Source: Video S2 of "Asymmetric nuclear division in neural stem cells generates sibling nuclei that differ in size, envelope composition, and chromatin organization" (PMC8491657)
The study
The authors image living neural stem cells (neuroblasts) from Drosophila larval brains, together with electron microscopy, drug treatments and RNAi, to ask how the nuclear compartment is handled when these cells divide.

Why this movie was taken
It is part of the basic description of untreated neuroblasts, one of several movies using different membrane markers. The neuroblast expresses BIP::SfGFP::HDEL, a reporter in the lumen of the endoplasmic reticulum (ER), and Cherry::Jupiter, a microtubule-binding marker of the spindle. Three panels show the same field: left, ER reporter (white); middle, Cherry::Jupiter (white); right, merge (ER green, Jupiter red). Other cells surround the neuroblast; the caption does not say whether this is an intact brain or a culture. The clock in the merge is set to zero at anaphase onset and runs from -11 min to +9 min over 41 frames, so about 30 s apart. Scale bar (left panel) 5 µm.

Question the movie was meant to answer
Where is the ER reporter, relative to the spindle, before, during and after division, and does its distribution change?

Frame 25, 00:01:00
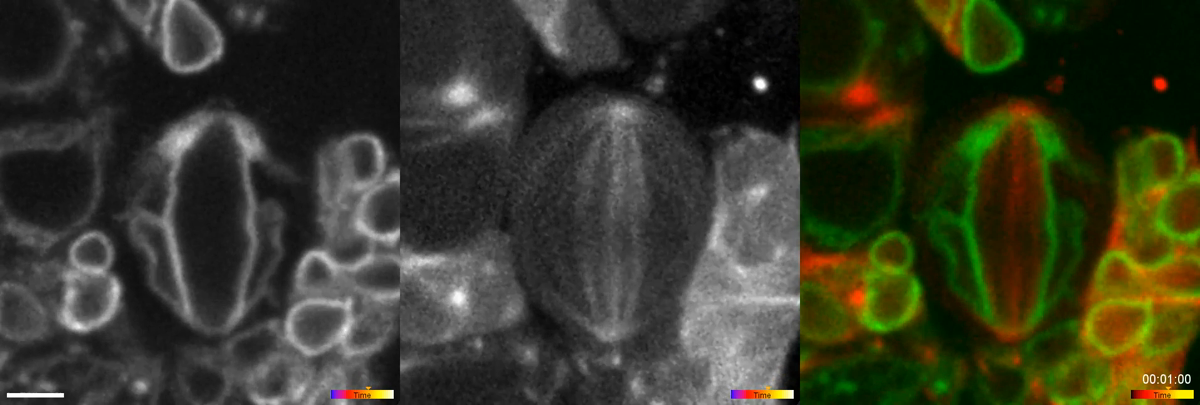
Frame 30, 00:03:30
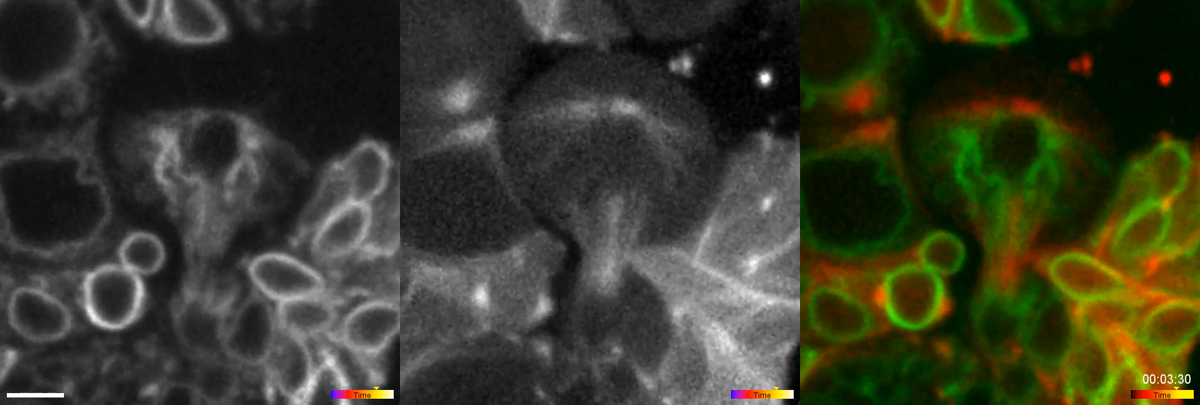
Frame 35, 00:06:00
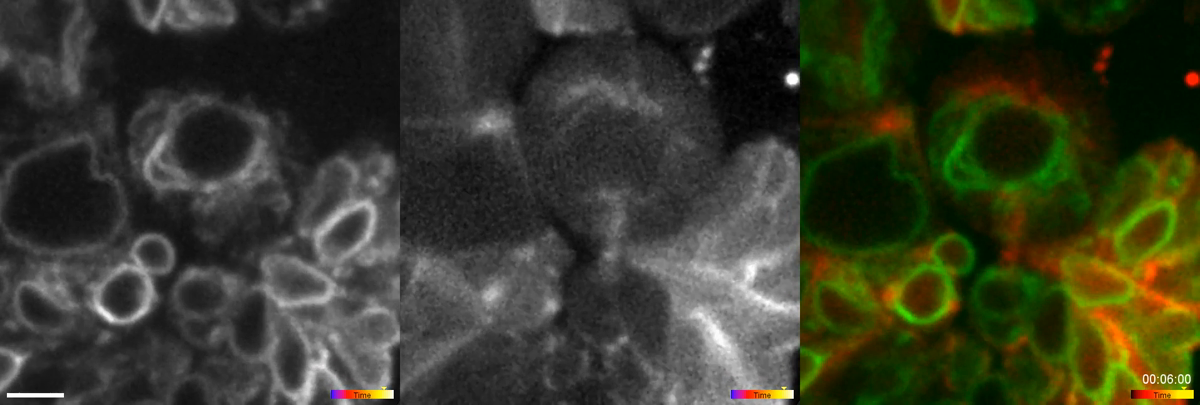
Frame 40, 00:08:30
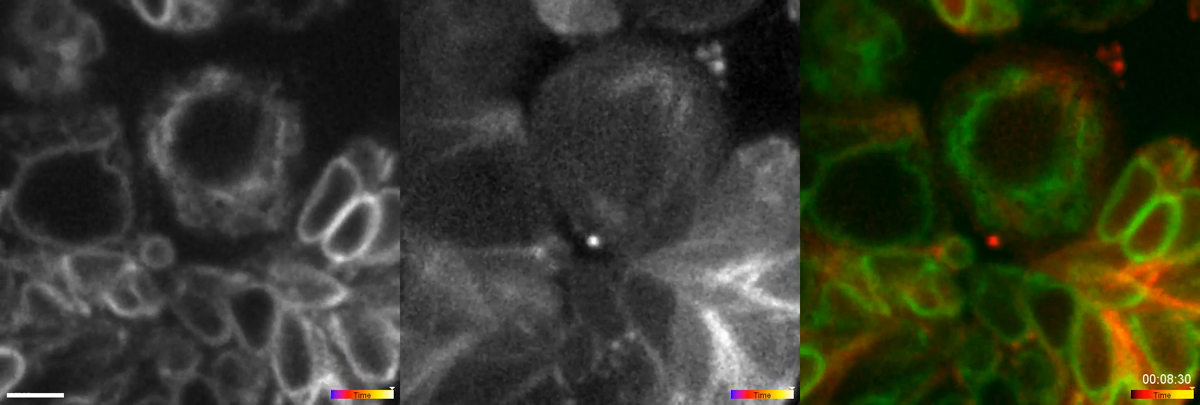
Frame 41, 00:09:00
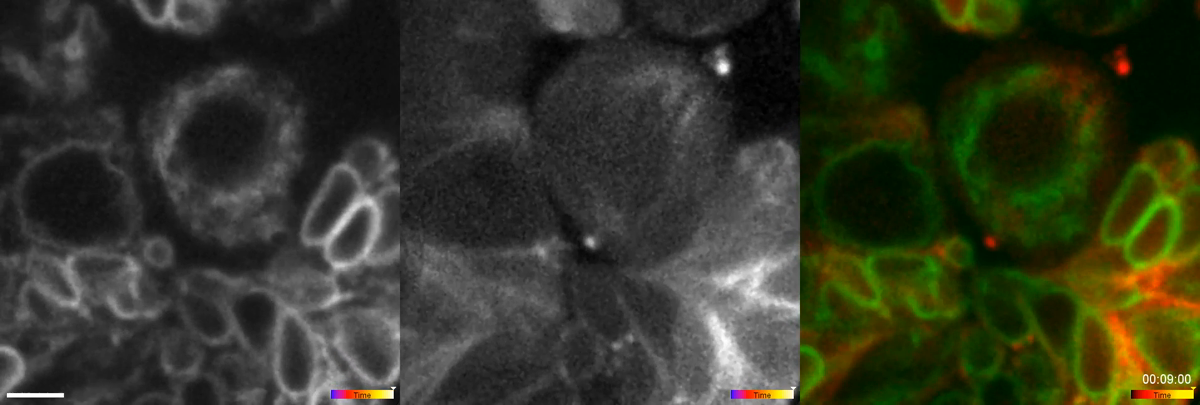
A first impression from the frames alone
Sibling nuclei start at similar small sizes and diverge mainly by growth of the apical one. Seen: at 3:30 the apical compartment is about 4.5 µm and the basal one about 3.5 µm; the apical one swells to about 8 µm by 7:30 while the basal one stays about 3 to 4 µm as far as 6:00. Inference: nuclear size is set after segregation, by unequal membrane, cytoplasm or import, not simply by where the old envelope is cut.

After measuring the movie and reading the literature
Stem-cell nucleus outgrows its sister after division
In three of three measurable movies of dividing fly neural stem cells, the stem cell's new nucleus starts moderately larger than or close to its sister's and then grows much more in absolute size, a result the source paper already measures and headlines.

What cannot be shown comes first. This movie is one cell in one plane, with no DNA or import marker, so volumes and cause are untested here. The basal nucleus cannot be measured after 6:30.

A fly neuroblast divides into a large neuroblast and a small ganglion mother cell (GMC), keeping a membrane envelope around its spindle. The first reader saw two new nuclei of similar size, the upper of which then swelled. The swelling is real: the apical lumen grew from 3.87 to 7.72 µm between 3:30 and 7:30 and levelled off, while the basal one stayed at 2.9-3.4 µm to 6:30. A neighbouring nucleus stayed at 3.2-3.5 µm, and the rim-peak measure agrees. Brightness is flat.

The apical nucleus grows in 3 of 3 measured movies: this one, the CD8 movie (2.90 to 6.16 µm) and the lamin movie (3.9 to about 7 µm). The basal nucleus is less uniform. Its growth factor is clearly smaller in 2 of 3. In the lamin movie it rises from 1.99 to 3.32 µm, nearly the neuroblast's factor, although the early rim is blurred and focus may explain part of it.

'Similar sizes' is loose. A 1.26 diameter ratio is about twofold in volume, and the paper's population gives about 4.5-fold at sealing. Figure 6E does show ratios near 1.0-1.4 in anaphase and early telophase.

The paper reports the finding in full, as the heading of a results section and of Figure 5. It plots both nuclei over time and gives a volume ratio rising from about 4.5 to about 37. Its model is also the reader's inference: sealing first, then growth limited by available membrane. The reservoir is about 20 times larger in the neuroblast and is depleted during growth; with delayed cytokinesis both nuclei grow at similar rates until the furrow narrows. The cut still contributes, since nuclear size at sealing follows spindle geometry. So the interpretation is partly supported.

Import is not excluded. Nucleoporins are about twofold enriched in neuroblast nuclei. Against it as main driver, much net NLS accumulation comes after late telophase while growth ends near 480 s, but this is only a timing argument.

Earlier work showed asymmetric ER partitioning in these cells (PMC4554919). What is left is a weak hint that GMC nuclei grow a little. The finding is genuine and already published by its own authors, so I score it low.

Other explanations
1. Unequal import or nuclear pores as the main driver (about 25-30%, likely a contributor). For: Nup58 and Nup107 are about twofold enriched in neuroblast nuclei right after formation (Fig. S1E). Against, weakly: the cytoplasmic/nuclear NLS ratio is still about 0.73 in late telophase (example at 360 s) and falls to about 0.3 by interphase (example at 740 s), whereas growth ends near 480 s, so much net NLS accumulation comes late; import of other cargo is not excluded. Cytoplasmic volume alone is disfavoured because large and small nuclei persist in one cytoplasm after late cytokinesis failure. 2. Size fixed by the cut alone (under 3%): apical growth after sealing in 3 of 3 measured movies. 3. Focus artefact (under 5% for the apical nucleus, more for the basal). For: single plane, basal blur after frame 36, one reference nucleus drifting out. Against: smooth growth then plateau, stable neighbour, two other markers. 4. Both nuclei grow by the same factor (about 5%): mmc6 leans this way (x1.67 versus x1.8-1.9), though its early GMC rim is blurred; main and mmc2 do not (1 for, 2 against).

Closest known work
PMC8491657 (opened; the source): the same finding with the same marker, larger n and perturbations; nothing is left as new apart from the weak GMC-growth hint. PMC4554919 (passages opened): ER is asymmetrically partitioned toward the apical pole and neuroblast; the passages read do not measure daughter nuclear growth. The source cites sea urchin and Xenopus embryo work on competition for membrane (its reference 26); not retrieved by my searches and not opened.

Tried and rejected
Basal diameters after frame 36 (wrong lumen). Bright neighbour as reference (leaves the plane). First mmc6 GMC track (wrong seed), redone with per-frame seeds. mmc4 and mmc5 for sizes: the newborn GMC nucleus cannot be told from adjoining nuclei with confidence. mmc8 gives no growth.

